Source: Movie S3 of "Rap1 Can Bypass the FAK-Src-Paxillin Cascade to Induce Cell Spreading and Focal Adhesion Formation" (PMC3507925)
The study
The authors replate cultured human A549-Epac1 cells (A549 carcinoma cells expressing Epac1) onto fibronectin, film them on the matrix, and use custom image analysis to test what the small GTPase Rap1 does in cell spreading. Rap1 is switched on with 007, a compound that activates Epac1.

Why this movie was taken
It shows the automated cell detection on a cell in the basal condition, without 007. The cell expresses GFP-Lifeact, which labels F-actin (greyscale, brighter where there is more signal). The red line is the cell edge found by the software (local watershed segmentation after smoothing), not a stain. Cells were trypsinised and kept in suspension for 1 hour before plating. Single panel, live epifluorescence, 63× objective, cropped to one cell. One frame every 5 min; the printed clock runs from 30 to 210 min, with filming begun about 30 min after plating. Scale bar 10 µm.

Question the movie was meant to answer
Can the software follow the edge of an unstimulated cell on fibronectin, and how do the outlined area and shape behave over time?

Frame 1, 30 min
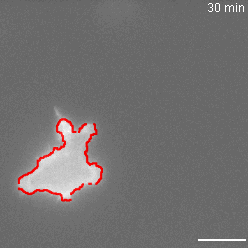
This A549-Epac1 carcinoma cell is rebuilding its adhesions after trypsin and an hour in suspension. In spreading cells generally, integrins bind fibronectin and couple through talin and related adaptors to actin; Arp2/3-driven branched actin pushes the membrane outward, while myosin II pulls it back, so the edge records the balance of protrusion, adhesion and contraction. Rap1-GTP is known to strengthen integrin adhesion and to shift that balance toward protrusion. Here Epac1 has not been activated by 007, so Rap1 has only its basal activity, and the film asks how area and shape behave without that push.

At 30 min the cell has already attached and begun to spread, but unevenly: it is only about 17 µm across, with a broad body, two knobs on a neck and blunt corners separated by concave edges. Such edges suggest tension between a few adhesive points, though adhesions are not labelled. GFP-Lifeact is somewhat brighter in the knobs and corners, probably F-actin-rich protrusions, although thicker cytoplasm would also brighten them in epifluorescence. A thin actin-containing spike beyond one knob, a filopodium or retraction fibre, lies outside the detected edge, so the outlined area represents the cell body and broad protrusions, not its finest extensions.

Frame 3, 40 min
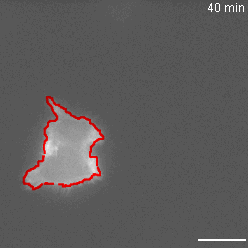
The cell is remodelling its edge more than enlarging its footprint: it advances on one side while withdrawing on another. By 35 min actin-containing cytoplasm has filled the cleft between the two knobs, making one broad lobe. By 40 min the neck has widened and a tapered protrusion has grown from that end, while the opposite margin, still advanced at 35 min, has pulled back 3–4 µm. Fine actin-containing fibres left beyond that margin are probably retraction fibres, still attached to fibronectin. Over these 10 min the edge takes about 70 µm² of new ground but gives up about 50 µm², so outlined area rises by only about an eighth, as expected if protrusion is only weakly stabilised at basal Rap1 activity.

GFP-Lifeact now concentrates at the flank beside the old neck and at one corner, perhaps from local actin assembly or contractile bundling, though membrane folding could also brighten them. The outline includes the new tapered protrusion but not the retraction fibres.

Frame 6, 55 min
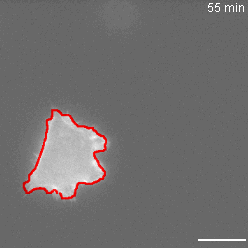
The cell is still testing the fibronectin around it: F-actin-rich protrusions form and collapse within 5–10 minutes, while a few sites hold. The tapered protrusion has shortened by almost 3 µm into a blunt corner, mostly by 45 min. The margin that had withdrawn by 40 min pushed out again, about 4–5 µm by 50 min, then lost roughly half that gain by 55 min. The neighbouring corner shrank, returned as a spike and broadened into a lobe. Such reversals suggest that branched actin assembles readily but few new adhesions mature enough to resist myosin II, though neither is labelled.

One corner barely moves throughout, so it probably has firmer adhesion. The flank running from it has filled in and straightened, as if under tension between two anchors. Its Lifeact-rich patch largely vanished by 45 min, favouring a transient ruffle or actin burst over the lasting bundle I allowed. Outlined area rises only modestly by eye; the brighter cell is not evidence of more F-actin, because the background brightens too.

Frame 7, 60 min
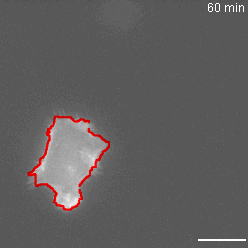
The cell is now contracting more than it is spreading: its outlined area falls by about 6%. One lobe withdraws by roughly 3–4 µm, leaving an oblique flank with fine actin-containing fibres beyond it, and the neighbouring cleft largely fills. Both ends of the long, straight flank also retreat, leaving fibres at the former tip and a spike with faint strands at the other corner. I judged that corner firmly anchored; it has now partly released, so its grip was temporary. Myosin II tension probably pulled these edges in where adhesions gave way, though neither is labelled.

Against that trend, the small lobe next to this corner advances about 2 µm into a rounded, Lifeact-rich knob on a waist. Above background it is nearly twice as bright as the cell body, suggesting local F-actin enrichment, through ruffling or a bleb that has gained an actin cortex. Thicker cytoplasm could contribute.

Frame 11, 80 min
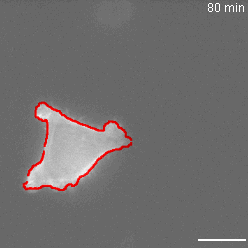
The cell resumes spreading, but by redistributing its protrusions into separate arms rather than advancing all around. The withdrawal at 60 min was therefore temporary: outlined area has risen by about a sixth, most of it by 65 min, when two corners have pushed out rounded lobes. At 70 min an actin-containing sheet bulges from the flank beyond a straight line, probably the old body edge, and is gone from there by 75 min. The corner beside it then advances in two steps, ending nearly 5 µm beyond its 60-min position, and its base broadens, suggesting that adhesion holds there for now.

Meanwhile, the Lifeact-rich knob narrows, changes shape and withdraws by about 3 µm between 75 and 80 min. A faint sheet beside it at 70 min, missed by the outline, favours ruffling over a bleb. Concave edges now link three arms, with Lifeact stronger along one of them, perhaps a contractile actin bundle. Shape thus changes much more than area, consistent with weakly stabilised protrusion at basal Rap1 activity.

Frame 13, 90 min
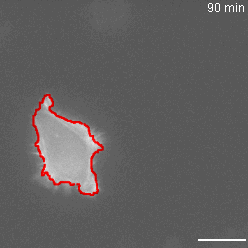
The cell dismantles its three-armed shape: two arms withdraw and the third narrows as new protrusions form between them, turning it into an irregular four-cornered body. The longest arm shortens by about 2 µm by 85 min and a further 4 µm by 90 min, and another tip draws in by about 4–5 µm. Fine Lifeact-positive fibres mark the vacated ground, so membrane probably remained attached at points while myosin II tension pulled the body inward. The hold I inferred after the 80-min advance was therefore temporary.

Between these arms, the Lifeact-rich flank becomes a bright, ruffle-like bulge at 85 min, then a lobe about 4 µm beyond the old edge. This favours actin-driven protrusion over the contractile bundle I suggested. The opposite concave flank also fills outward, with short spikes that may be filopodia. Up to 85 min these gains still lead and outlined area rises slightly, to about 213 µm². Contraction then wins abruptly: within 5 min the edge gives up about 70 µm² and gains only about 20, so area falls by more than a fifth. The outline omits most fine fibres.

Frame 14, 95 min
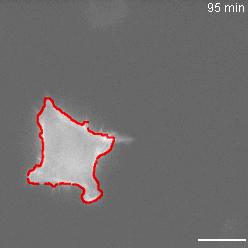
The cell reverses the contraction seen at 90 min and pushes out at three of its four corners, so its outlined area rises by nearly a fifth. One corner, reduced to a small point at 90 min, advances about 3 µm as a rounded lobe over ground where faint Lifeact-positive fibres remained. Those attachments may have eased its return, as retraction fibres do when daughter cells respread after division (PMC7614879). The neighbouring lobe extends nearly 2 µm on a waist.

The corner beside the former ruffle-like bulge advances 2–3 µm and broadens, with Lifeact-rich actin along its edge. A spike reaches about 4 µm farther, over ground the longest arm covered at 80 min but where no fibre showed at 90 min, so it is probably a newly grown filopodium; a fibre left by a brief protrusion between frames is also possible. The outline omits it.

The long flank opposite draws in by 1–1.5 µm, and concave edges link the corners, suggesting that myosin II tension continues between adhesive points. Protrusion is winning locally, not spreading uniformly.

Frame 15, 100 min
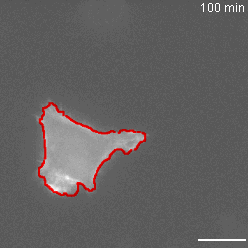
The cell is extending one arm and opening a new front while withdrawing lobes gained minutes earlier, so outlined area rises by less than a tenth. The corner with the spike at 95 min becomes an arm, its tip advancing 6–7 µm and passing the spike's end by over 2 µm. That supports a filopodium over a fibre left behind; it may have supplied early adhesions and a track for the advance. Lifeact-rich streaks in the arm suggest an actin meshwork or folds.

The nearly straight flank on the other side bulges out by about 2.5 µm as a rounded lobe. Lifeact concentrates at its rim and along a streak near the old edge, where it is nearly twice as bright as the cell body above background. This is probably a ruffling protrusion; a bleb gaining cortex beyond the old cortex is possible. The corners on either side of it withdraw by 2–2.5 µm, losing the 95-min gains, so those adhesions probably did not hold against contraction.

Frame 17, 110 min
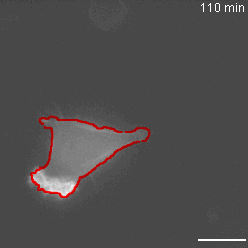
The cell is concentrating protrusive activity at one end while most other margins stay under tension, so outlined area slips by less than a tenth as shape changes strongly. The lobe opposite the top corner narrows and advances about 2 µm by 105 min. By 110 min it pulls back by that amount but spreads about 3.5 µm sideways, becoming a broad, sharply bounded Lifeact-rich band. Above background the band is more than two and a half times as bright as the cell body, the strongest contrast so far, probably marking a fresh burst of branched actin, perhaps folded into ruffles. Its return after fading at 105 min favours ruffling over the bleb I allowed earlier.

The top corner withdraws about 3 µm, and the small corner beside the active lobe disappears. Both leave fine actin-containing fibres, and the adjoining flank straightens, probably as myosin II contracts against failing adhesions. The long arm thins to a neck; its knob advances 2 µm, then loses over half that gain and shrinks. Its tip still holds beyond the 100-min position, suggesting some adhesion remains.

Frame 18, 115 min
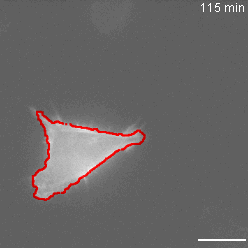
The cell shuts down the actin burst at its active end but keeps most of the ground there. The sharply bounded Lifeact-rich band is gone within 5 min, leaving that lobe slightly dimmer than the cell body. This is probably filament disassembly or collapse of a thick ruffle, with adhesions perhaps holding the flattened sheet. The lobe's outer corner advances about 1.5 µm, while its side facing the long arm retreats by about as much, erasing the notch and leaving a straighter flank.

Elsewhere, the upper-left corner tapers into a spike, extending about 1.5 µm with a fine fibre beyond it. The top flank draws in about 1 µm, as does the long arm's tip; fine Lifeact-positive fibres there fit partial retraction. Gains and losses nearly cancel, so outlined area falls by only about 5%.

The body looks brighter because the display rescales once the intense band is gone, and the background brightens with it; it is not evidence of more F-actin.

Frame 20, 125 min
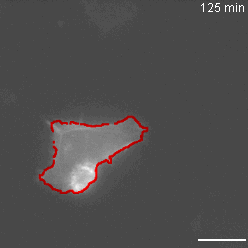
The cell is shifting protrusion among its three ends, so its shape changes while outlined area stays nearly constant by eye. The upper-left arm extends about 2.5 µm by 120 min, then withdraws roughly 6 µm, leaving fine Lifeact-positive fibres. That probably reflects weak tip adhesion yielding to myosin II tension. The long arm instead broadens into a paddle: its Lifeact-rich upper lobe at 120 min dims, yet the ground is kept, so new adhesions may be holding it for now.

At the lower end, the outer corner draws back about 2 µm as ruffled actin reappears, so the hold I suggested at 115 min was brief. By 125 min the adjacent flank pushes out nearly 4 µm, forming a 5-µm bulge with a Lifeact-rich, ring-like rim that stands out strongly from the cell body. A folded or circular ruffle is plausible. However, its inner arc lies near the old edge, so a bleb that has gained its own cortex also fits; these 5-min frames cannot separate them.

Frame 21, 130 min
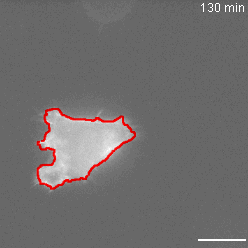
The cell swaps its active side: protrusion moves to the flank away from the long arm, while the arm and the Lifeact-rich bulge withdraw. Gains and losses almost cancel, so outlined area is unchanged by eye. The bulge's ring-like rim disappears and its margin pulls in about 2.5–3 µm, so its actin was short-lived; rapid collapse fits either a ruffle or a retracting bleb and does not settle that question.

The long arm shortens by about 2.5 µm, with faint fibres beyond it, so the hold I suggested at 125 min was brief. Lifeact is locally stronger along the adjoining oblique flank, possibly a contracting cortical bundle or thickened cytoplasm. Meanwhile, the upper-left corner re-extends about 2.5 µm as a rounded lobe near the fibres left earlier, a pointed protrusion advances about 3 µm midway down that side, and the lower-left corner broadens. The edge between these last two stays put, leaving a deep notch, so protrusion is initiated at discrete sites.

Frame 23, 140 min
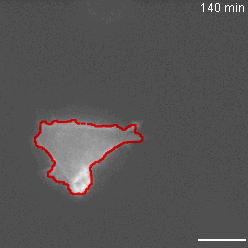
The cell is redistributing protrusion again: it re-extends the long arm and opens a new lower lobe while other margins withdraw, so outlined area slips by less than a tenth by eye. At 135 min the arm sends out two faint actin-containing prongs about 2.5 µm beyond the detected edge. By 140 min a forked tip occupies much of that ground, so the outline's brief retreat there was partly a detection miss. The flank below loses its Lifeact enrichment, arguing against the lasting contractile bundle I considered.

After 135 min, the lower margin advances about 3.5 µm as a lobe, with Lifeact concentrated around its rim and across its base near the old edge. This renewed actin burst fits ruffling, but a bleb gaining cortex remains possible.

The mid-side protrusion broadens, then partly withdraws; the upper-left corner retreats about 2.5 µm, erasing the notch between them. The lower-left lobe also shrinks by about 2 µm. Probably myosin II tension overcomes weak adhesions as new protrusions form elsewhere.

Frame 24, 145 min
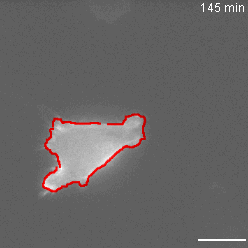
The cell trades its lower lobe for a new lower-left one and widens the long arm, so outlined area rises by less than a tenth. The Lifeact-rich lower lobe shrinks within 5 min to a small nub about 1.5–2 µm shorter and loses its bright rim. That rapid turnover still fits either a ruffle or a retracting bleb. The neighbouring lower-left lobe, which was shrinking at 140 min, pushes out about 2.5 µm with Lifeact-rich rim and neck. A spike reaches about 2 µm farther, probably a filopodium, and the outline omits it.

The arm's fork fills in and nearly doubles in width to a 7-µm paddle while its tip barely advances, as if actin-driven protrusion spread sideways from the prongs. The upper-left margin withdraws 2–3 µm, leaving faint fibres, which probably reflects contraction against weak adhesions.

The oblique flank moves outward about 1.5 µm as it straightens, and Lifeact is again stronger there. A transient, recurring cortical bundle under tension is therefore possible, although thicker cytoplasm would look similar.

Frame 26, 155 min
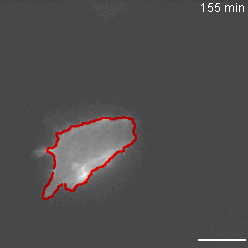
The cell abandons much of its angular shape for a smoother, elongated body, while protrusion continues at a few points on the lower and left margins. The long arm's paddle merges into the body as its end retreats nearly 2 µm and the upper flank bulges about 1 µm. The upper-left corner withdraws about 3 µm, mostly after 150 min. Outlined area slips by less than a tenth by eye.

By 150 min, the lower-left lobe reaches about 2 µm farther as a rounded knob over ground near the earlier spike, which may have guided it. It then tapers into a finger. On the left, a fine actin-containing spike thickens into a wedge, probably a filopodium or retraction fibre being filled in; the outline includes only its base.

Lifeact-rich streaks run along the oblique flank at 150 min and persist partly, strengthening the case for a transient contractile bundle, though folds remain possible. A bright actin cluster then appears at its lower end, beside a new 2-µm bulge, probably reflecting another ruffling burst.

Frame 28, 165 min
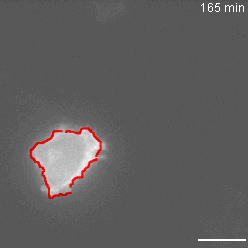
The cell briefly spreads toward its left and lower sides, then pulls in its opposite end, so its body shifts leftward as well as shrinking. By 160 min the wedge on the left has become a rounded lobe about 2 µm beyond its earlier tip, supporting actin-driven filling of that spike. The lower finger is replaced by a broad, Lifeact-rich ruffled lobe, while the end left by the long arm stays extended, its edge now concave between two corners as if under tension, with a fibre below it.

That end then withdraws about 7 µm within 5 min, the largest retreat so far. Its adhesions probably failed under myosin II tension, much like rear release in migrating cells. Short actin-containing remnants and a Lifeact-rich band at the new margin fit a gathered, thickened cortex, though ruffling is possible. The left lobe retreats less than 2 µm as the notch below it fills, and the lower ruffles fade. Outlined area rises by about a tenth to 160 min, then drops by a third in 5 min to about 126 µm², below its value at the start of the film and the steepest loss so far.

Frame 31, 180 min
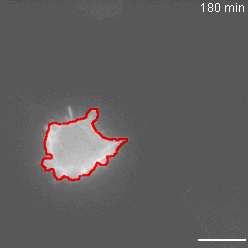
The cell regains protrusion on the side it had just retracted and withdraws from the left and below, so its body drifts back toward the right, and the earlier leftward shift was not lasting. The left lobe pulls in about 3 µm by 170 min, and the lower end retreats nearly 4 µm in stages, probably as adhesions yield to myosin II tension.

By 170 min the opposite flank fills outward beside bright Lifeact foci, likely an actin burst or ruffles that soon dim. A fine actin fibre beyond it reaches almost exactly where the pointed arm ends at 180 min, so a filopodium or surviving retraction fibre may have guided the advance. That arm and an upper knob each extend roughly 3.5 µm after 175 min, linked by a concave edge suggesting tension between adhesive points. An upper spike lengthens beyond a nearly stationary margin, favouring a filopodium, and the outline omits it. Outlined area is no larger at 175 min than at 165, then recovers by only about an eighth.

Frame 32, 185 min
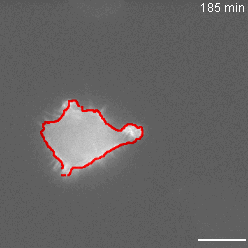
The cell concentrates its protrusion on the upper and right sides and draws in below and on the lower left. Its outlined area rises about a tenth, but this again comes with relocation. The pointed arm advances about 3 µm and swells into a Lifeact-rich knob; folded streaks inside it suggest ruffling actin, though a bleb that has gained a cortex is possible.

The top margin pushes out about 4 µm around the former spike, forming a lobe that passes the spike's end by over 1 µm. This strengthens the filopodium reading and suggests that the spike guided the advance. The upper knob merges into the body as the margin fills in around it.

The lower margin withdraws 1.5–2.5 µm and loses its small lobes, becoming smooth and nearly straight, and the lower-left lobe collapses by almost 4 µm. Fine Lifeact-positive fibres remain beyond both, so myosin II probably pulled these edges in while membrane stayed attached at points.

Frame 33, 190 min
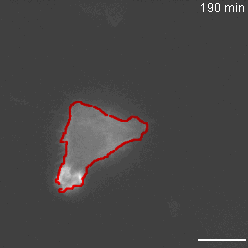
The cell restarts protrusion at the lower-left lobe that had just collapsed and releases its left side. The narrow lower-left stub advances about 3.5 µm and widens into a lobe over 5 µm across. Two Lifeact-rich patches and folded streaks inside it probably mark a burst of branched actin thrown into ruffles, and the fibres left there at 185 min may have eased its return. The dimmer cell body likely reflects display rescaling to this bright lobe.

The left corner withdraws about 4–5 µm, leaving a nearly straight flank with one small point, probably as its adhesions yielded to myosin II tension. The right arm loses its Lifeact-rich streaks, yet its tip gains about 1 µm and its neck widens by about 2 µm. Filling out rather than retracting favours a ruffle over a bleb. Gains and losses nearly cancel: the cell becomes three-cornered while outlined area rises by only about 5%.

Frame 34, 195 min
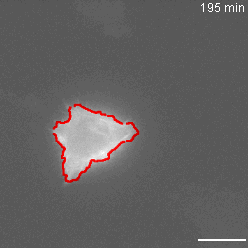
The cell shuts down its lower-left actin burst and restarts protrusion on the left side it had just released, but its other two ends withdraw, so outlined area falls by about a tenth by eye. The Lifeact-rich patches and folds in the lower-left lobe disappear within 5 min. That lobe shortens by about 2 µm and tapers, probably as its branched actin disassembles and myosin II pulls in a weakly attached tip.

The left flank pushes out about 2.5 µm as a blunt lobe just above the small point left at 190 min, with Lifeact enriched along its lower side. A surviving attachment there may have eased its return.

The right arm withdraws nearly 2 µm, so its filling-out at 190 min was only a brief gain. Lifeact strengthens along the adjoining lower flank and peaks at a small bulge less than 1 µm beyond the old edge. Streaks running along the arm's lower edge suggest contractile bundling, while the bulge fits a local ruffle. The brighter cell body is not evidence of more F-actin, because the background brightens too.

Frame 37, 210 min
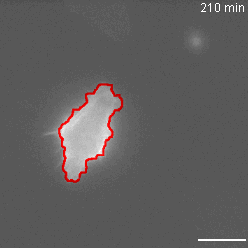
The cell finishes by changing its axis rather than spreading: it becomes an elongated body about 20 µm long, its outlined area dipping to about 130 µm² at 205 min before a partial recovery to about 140. The right arm withdraws 5–6 µm in two similar steps, by 200 and by 205 min. After 200 min the upper end advances about 5 µm as two lobes, and an actin-containing spike at 205 min precedes part of that advance.

The left lobe first narrows into a knob, then collapses by 205 min. A fine Lifeact-positive fibre remains, probably a retraction fibre, although it reaches about 1 µm past the old tip, so a filopodium is possible. The lower-left tip roughly holds. By 210 min a Lifeact streak parallels the upper-left flank, perhaps a contractile bundle.

Over the film, this basal cell protrudes readily but does not keep its gains: outlined area grew by over 40% to peaks at 85 and 100 min, stayed mostly above 170 µm² until 160 min, then collapsed to about its starting value. That fits weakly stabilised adhesion, but linking it to low Rap1 activity requires 007-treated cells. The outline follows broad lobes but often misses fine fibres.

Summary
A spreading cell gains ground when actin pushes its membrane outward and integrin adhesions hold the new edge against myosin II. This basal A549-Epac1 cell keeps pushing but rarely holds: only about 60% of newly covered ground is still covered 5 min later, and about 45% after 10 min. Adhesions and myosin are unlabelled, so the mechanism is inferred. The cell had already attached by 30 min, with an irregular outline. It reshuffled lobes until 60 min, formed three arms by 80 min, and lost over a fifth of its area as they were dismantled from 85 to 90 min. It recovered at once and from 95 to 125 min grew a long arm, with Lifeact-rich bursts at its lower end (110, 125 min). Protrusion then moved from side to side until 160 min. By 165 min one end had withdrawn about 7 µm within 5 min and a third of the area was gone, leaving a compact cell. It re-extended on that side until 190 min, then changed axis, ending at 210 min elongated and displaced. Fine fibres left behind many withdrawing edges suggest that points of membrane stayed attached.

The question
The movie answers this partly. The software follows the body and broad lobes through large shape changes (90, 125, 165, 210 min). It omits most fine fibres and spikes (30, 90, 165, 210 min), briefly missed the arm's faint prongs at 135 min, and its drawn line has gaps (30, 125 min). No independent manual trace is shown to measure its accuracy.

Outlined area rises, then falls back: about 150 µm² at 30 min, 185 at 45–55, peaks of about 213 at 85 and 100 with a dip to 166 at 90, 172–198 from 105 to 160, 126 at 165, a partial recovery to 168 at 190, and 141 at 210. Shape changes far more, from lobed to armed, compact and elongated. In the companion 007 cell (Movie S4) the same measure climbs steadily from about 230 to 1000 µm² and keeps about 70–80% of newly gained ground. That fits a stabilising effect of Rap1, but these are single cells, and another basal cell (Movie S1) nearly doubles its area and largely keeps it, so this cell need not be typical.

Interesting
1. Lifeact-rich bursts recur around the lower end (110, 125, 140, 155–160, 190 min), reaching 2–2.8 times the cell body's signal above background and mostly fading within 5–10 min. Up to 160 min they come about 15 min apart. This could mean locally excitable branched actin, as ruffles or blebs gaining cortex. I am confident they recur, unsure of their type or of any rhythm at 5-min sampling. Test with second-scale confocal imaging of a membrane marker, with Arp2/3 or myosin inhibition.

2. Spikes often precede lobes over the same ground (95–100, 145–150, 155–160, 170–185 min). Filopodia or retraction fibres may pre-place adhesions; in other cells, sites where filopodia first attach often direct where later adhesions form (PMC4167701). Confidence is moderate, because some spikes lead nowhere. Test with TIRF of paxillin, compare lobe positions with chance, and disrupt filopodia or cut single fibres.

3. The centre of the outlined area wanders about 6 µm toward the long arm by 145 min and returns almost to its start at 165 min. It then shifts 7–8 µm by 210 min, largely toward the side that had retracted. Failed spreading may be becoming weakly directed migration. Confidence is low: this is one cell, and the only other object, a dim one at the field edge, does not follow it but is too faint and mobile to exclude stage drift. Test by tracking many cells with fiducial beads and myosin and adhesion markers.

